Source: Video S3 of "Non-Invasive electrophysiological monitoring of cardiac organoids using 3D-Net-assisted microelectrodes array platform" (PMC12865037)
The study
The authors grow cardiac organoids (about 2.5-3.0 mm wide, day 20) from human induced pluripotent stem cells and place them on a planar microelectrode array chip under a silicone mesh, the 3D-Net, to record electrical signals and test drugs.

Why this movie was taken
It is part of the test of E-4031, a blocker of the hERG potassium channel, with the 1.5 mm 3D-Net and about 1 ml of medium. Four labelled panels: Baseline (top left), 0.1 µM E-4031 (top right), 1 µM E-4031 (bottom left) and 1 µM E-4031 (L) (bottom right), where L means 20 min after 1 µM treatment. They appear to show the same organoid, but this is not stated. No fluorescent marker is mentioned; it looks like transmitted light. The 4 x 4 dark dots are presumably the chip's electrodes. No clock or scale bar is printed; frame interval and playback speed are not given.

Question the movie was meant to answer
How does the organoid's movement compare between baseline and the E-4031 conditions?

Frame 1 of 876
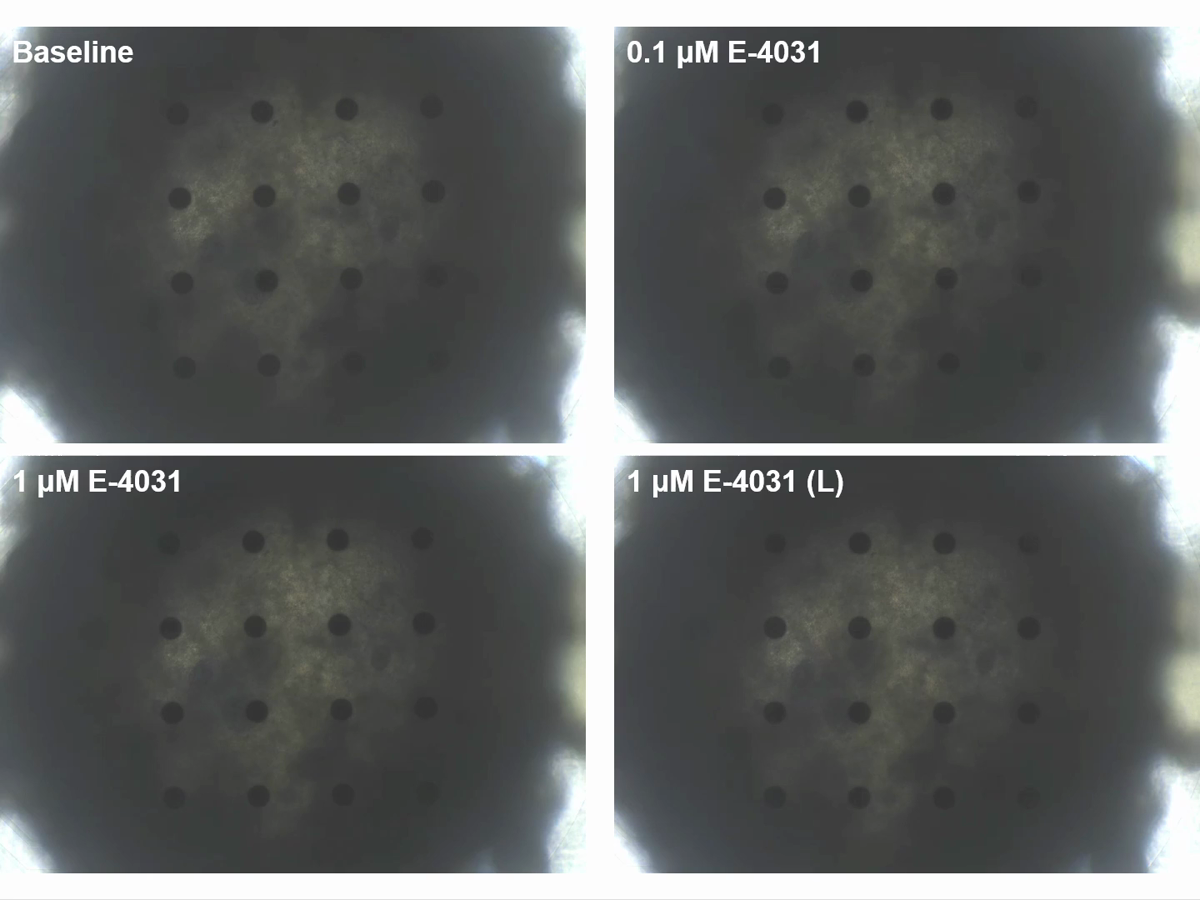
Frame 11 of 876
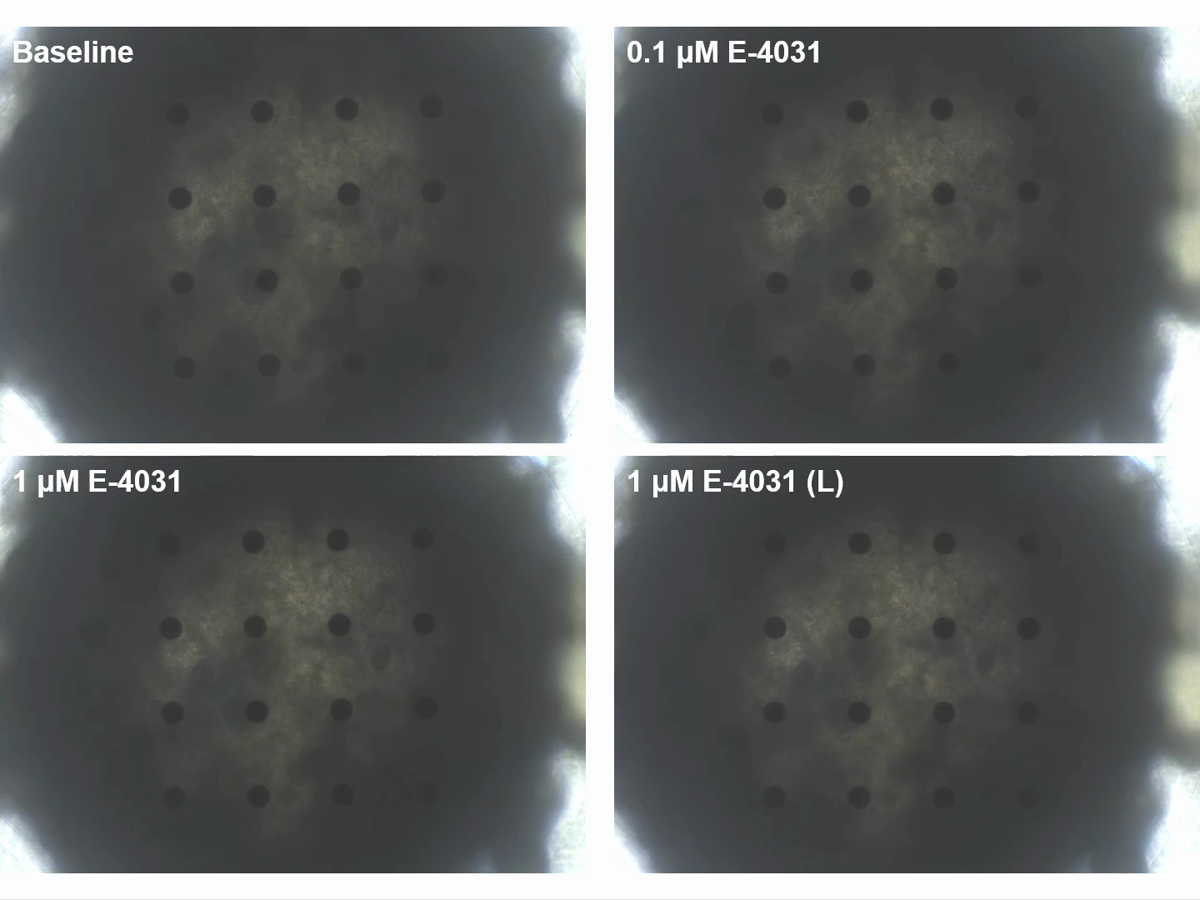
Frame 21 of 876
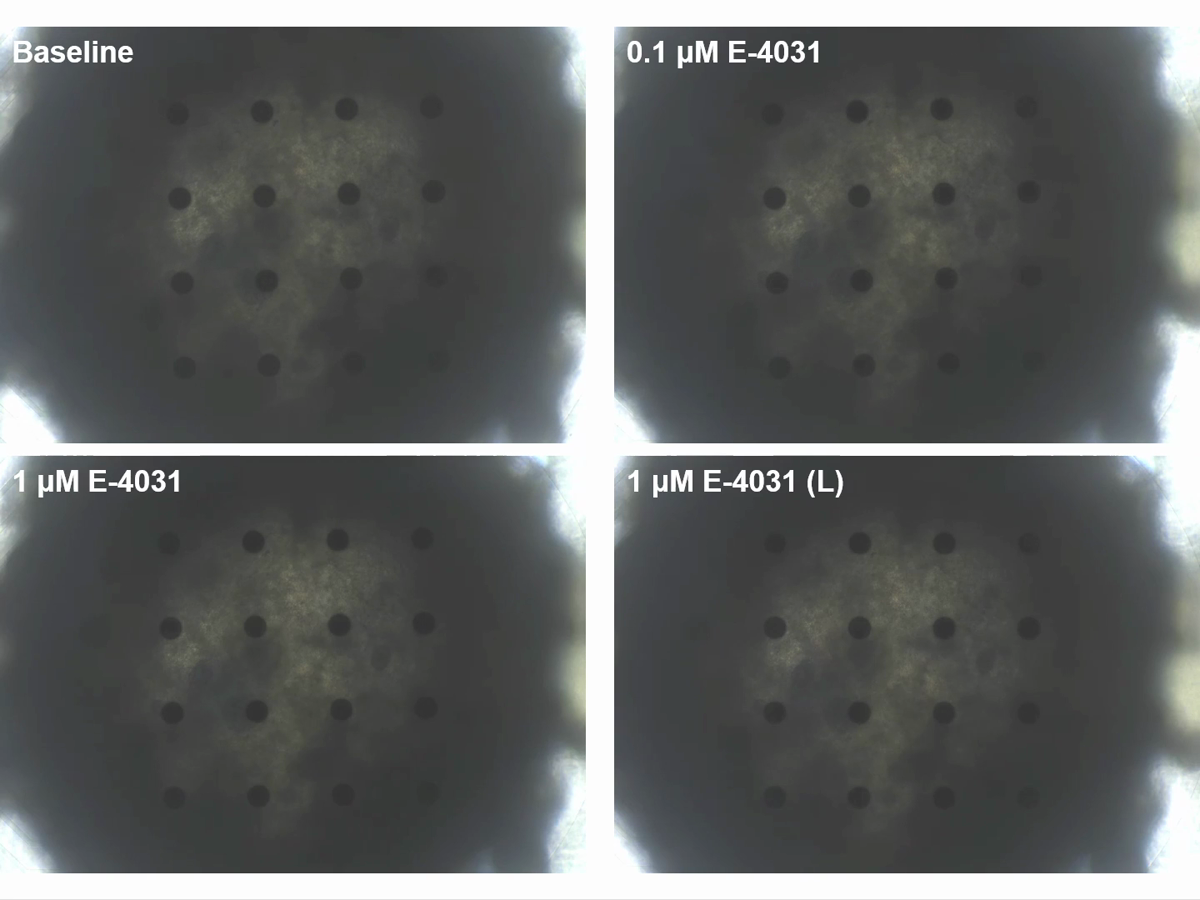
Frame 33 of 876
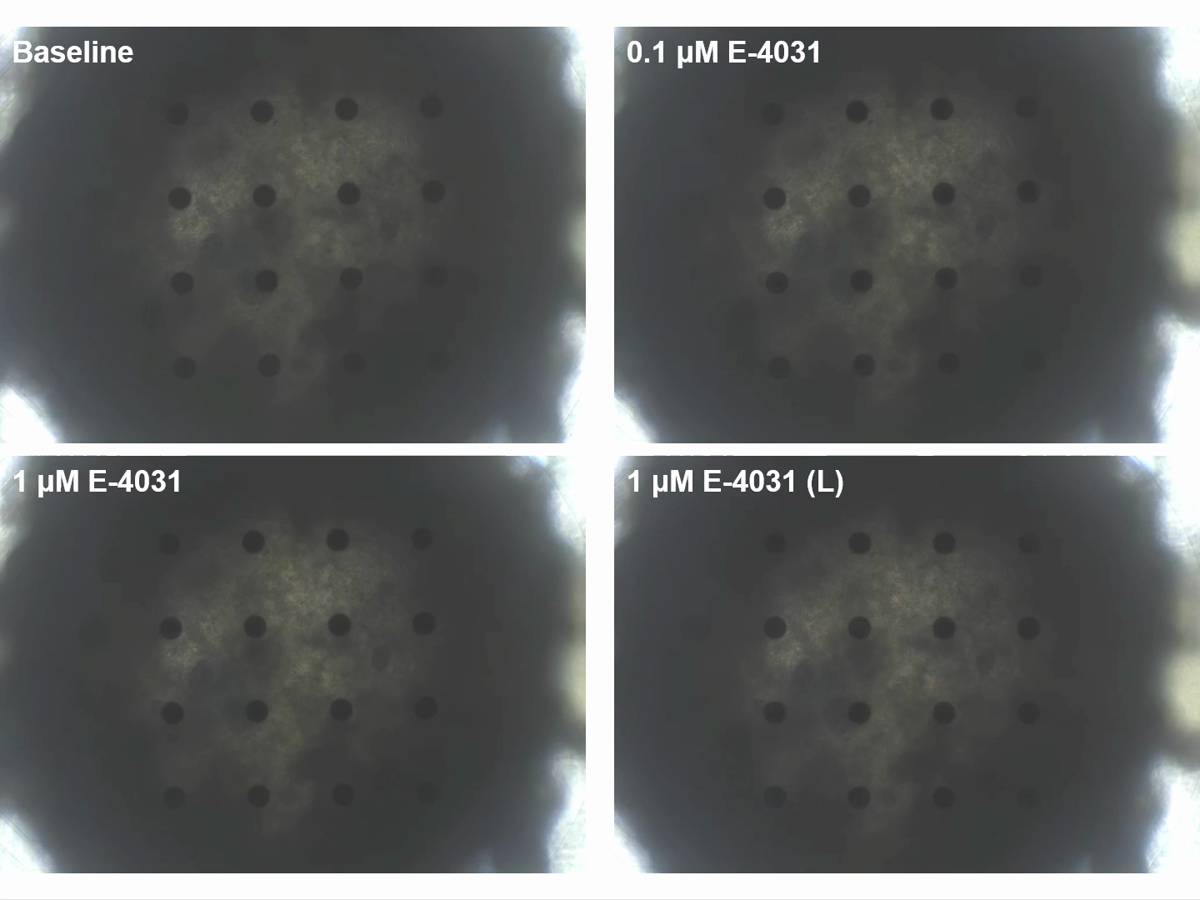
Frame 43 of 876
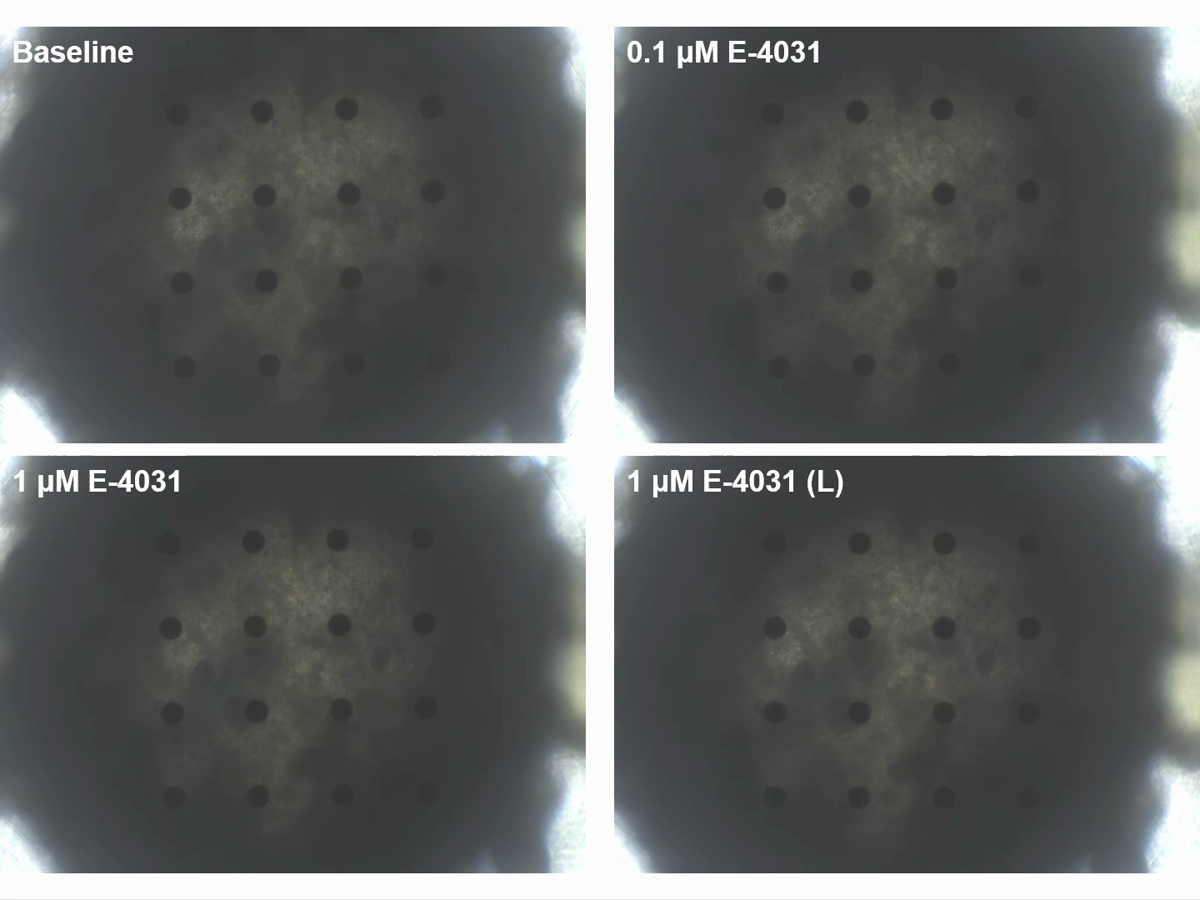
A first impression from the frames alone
Twitch duration and beat rate respond to different dose steps. Frame measurements in the notes give a half-height twitch of about 6.5 frames at baseline and about 8 in both 0.1 µM and acute 1 µM. The interval barely changes at 0.1 µM (about 41 to 43 frames), then grows about fourfold and becomes irregular at 1 µM. Twitch duration therefore seems to reach its limit at the low dose, while pacemaking fails only at the high dose. The lengthening at 0.1 µM does not depend on matching frame rates: as a share of the interval, the twitch rises from about 0.16 to 0.19. With hERG IC50 near 8 nM in other work, 0.1 µM should already remove most IKr wherever it reaches cells. It is also odd that long rests at 1 µM do not lengthen the twitch further, since block of IKr usually prolongs action potentials most at slow rates. Possible explanations are slow drug penetration to a deep pacemaker region, a small IKr reserve that alone keeps automaticity going, an action of 1 µM beyond hERG, or twitch length limited by calcium removal and not by action potential length.

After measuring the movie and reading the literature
Low drug dose lengthens edge beats, not rate
In one heart organoid a low dose of a potassium-channel blocker made each beat of the tissue edge about a fifth to a quarter longer while barely changing the rhythm, and a tenfold higher dose slowed the rhythm about fourfold without lengthening the edge beat any further.

E-4031 blocks hERG, the channel carrying IKr. IKr ends the action potential and, in immature stem-cell heart muscle, holds the resting potential, so its loss can lengthen beats and disturb pacing. The first reader saw these effects at different dose steps.

No further test could be run on three points: there is no time-matched vehicle clip of this organoid, no pacing and no voltage record with the movie. Everything below concerns one organoid.

At the margin the observation holds. Folding beats on their onsets and registering panels, the right-margin twitch lasts 6.8 frames at baseline, 8.1 at 0.1 µM and 7.9 at 1 µM, wider at 0.1 µM in 98% of 91 blocks. Displacement tracking agrees at 4 of 4 margin sites, and in all four 1 µM is no longer than 0.1 µM. The rise is unchanged; the fall is later. Intervals go from 40.9 to 42.8 frames, then 91-224, and no beat is seen in the late panel. Vehicle in another organoid changed duration by 4%, within error, and isoproterenol shortened it, though those traces were not margin-only. One clock error cannot explain interval +4.5% with margin +20 to 25%.

The claim that twitch duration reaches its limit at 0.1 µM cannot be extended beyond the margin. The paper's field potentials show no prolongation at 0.1 µM and +32% at 1 µM. Interior intensity blocks follow that pattern (8.45, 8.67, 10.1 frames), but displacement tracking lengthens at only 2 of 4 interior sites at either dose, so interior motion does not settle it. Penetration, mechanical loading, or marking FPD at the T-wave peak could each make margin and electrodes disagree.

Comparing 0.1 with 1 µM at a fixed site may also be confounded. By intensity, left-bottom tissue leads right-top in all 39 baseline and 0.1 µM beats and trails in 6 of 6 at 1 µM, and the interior's 3-frame lag vanishes; displacement tracking supports both changes. It does not support the reversal between right-top and right-bottom that intensity shows. A changed motion sequence is therefore seen; a new pacemaker site is only one inference.

The ingredients are known. The nearest paper opened, PMC7952584, reports longer contraction at 10-100 nM in 3D tissue; clusters and engineered tissue show relaxation changes before rhythm disturbance; E-4031 can depolarise such tissue to inexcitability. What remains new is small: edge motion changed at a dose the chip scored as inactive. Paced recordings with activation timing, in several organoids, would decide the rest.

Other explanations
1. Duration truly saturates at 0.1 µM throughout the organoid. For: margin 8.1 vs 7.9 frames, and 2 of 4 interior displacement sites do not lengthen at 1 µM. Against: FPD lengthens only at 1 µM, interior blocks likewise. About 0.15.

2. Equal margin widths at 0.1 and 1 µM are partly coincidental, because at 1 µM margin amplitude is about half and beat timing across the organoid differs, so a fixed site is loaded differently. About 0.45; compatible with the best explanation.

3. Slow penetration. For: margin lengthens first. Against: interior signals are weak and mechanically different; no penetration measurement. About 0.25 as a contributor.

4. Retimed clip or different frame rate. For: no clock, unequal clip lengths. Against: in one panel interval +4.5%, margin +20 to 25%, interior about +3%; one factor cannot do this. About 0.05.

5. Field shift, clipping, focus or codec. Against for margin: registered blocks and displacement tracking agree; no clipping at the 3 right sites (2-5% clipped at left-bottom in baseline and 0.1 µM). About 0.07 for margin; about 0.4 for the 1 µM interior widths.

6. Time, temperature or handling drift. Not excluded for this organoid; DMSO in one other organoid showed +4%. About 0.15.

7. Off-target action at 1 µM: untested, and not needed given known IKr dependence of resting potential.

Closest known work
Nearest: PMC7952584 (opened, passages). hiPSC 3D cardiac tissue: 100 nM E-4031 raised contraction-relaxation peak interval 1.3x and rate-corrected duration 1.4x (10CT); 10 nM sufficed in 7CT; inter-region correlation fell. Left as new here: margin lengthening in clips from an organoid whose paper scores 0.1 µM as inactive by FPD, and no extra lengthening at 1 µM despite fourfold slowing.

PMC4427273 (opened, results read): clusters; 40-60 nM lengthened the mechanical cycle, 200 nM gave arrhythmia. Same order of effects; different method and much larger prolongation.

PMC3197640 (opened, passages): engineered heart tissue; slower relaxation from 3 nM, irregular beating from 10 nM. Same order; lower doses.

PMC3396384 (opened, passages): IKr holds diastolic potential; explains arrest.

PMC7889062 (opened, passages): 100 nM prolongs action potentials; full block gives about 15% in its model.

PMC10070703 (opened, passages): spheroid field-potential shape depends on stimulation and recording site.

PMC6754438 (opened, passages): simultaneous voltage, calcium, contraction; no direct match.

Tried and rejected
Single-beat widths at 2-frame sampling (SD about 1 frame) were replaced by folds. In those, tissue PC1 was 7.56±0.22 vs 8.05±0.26, not clearly different. First 1 µM interior trace (10.3±1.0) was contaminated by drift. Whole-region deviation energy did not return to rest, so its widths were unused; its interior-minus-margin rise lag fell from 1.7 to 0.5 frames. A looser block map gave 15.7 frames for the 1 µM interior, implausible, and Lbot only 7.12 -> 7.67 at 0.1 µM. Alternate-beat halves vary: margin 6.5/7.1, 8.5/8.0, 8.2/7.1, so the 0.1 vs 1 µM margin difference is unresolved. Absolute time could not be fixed.

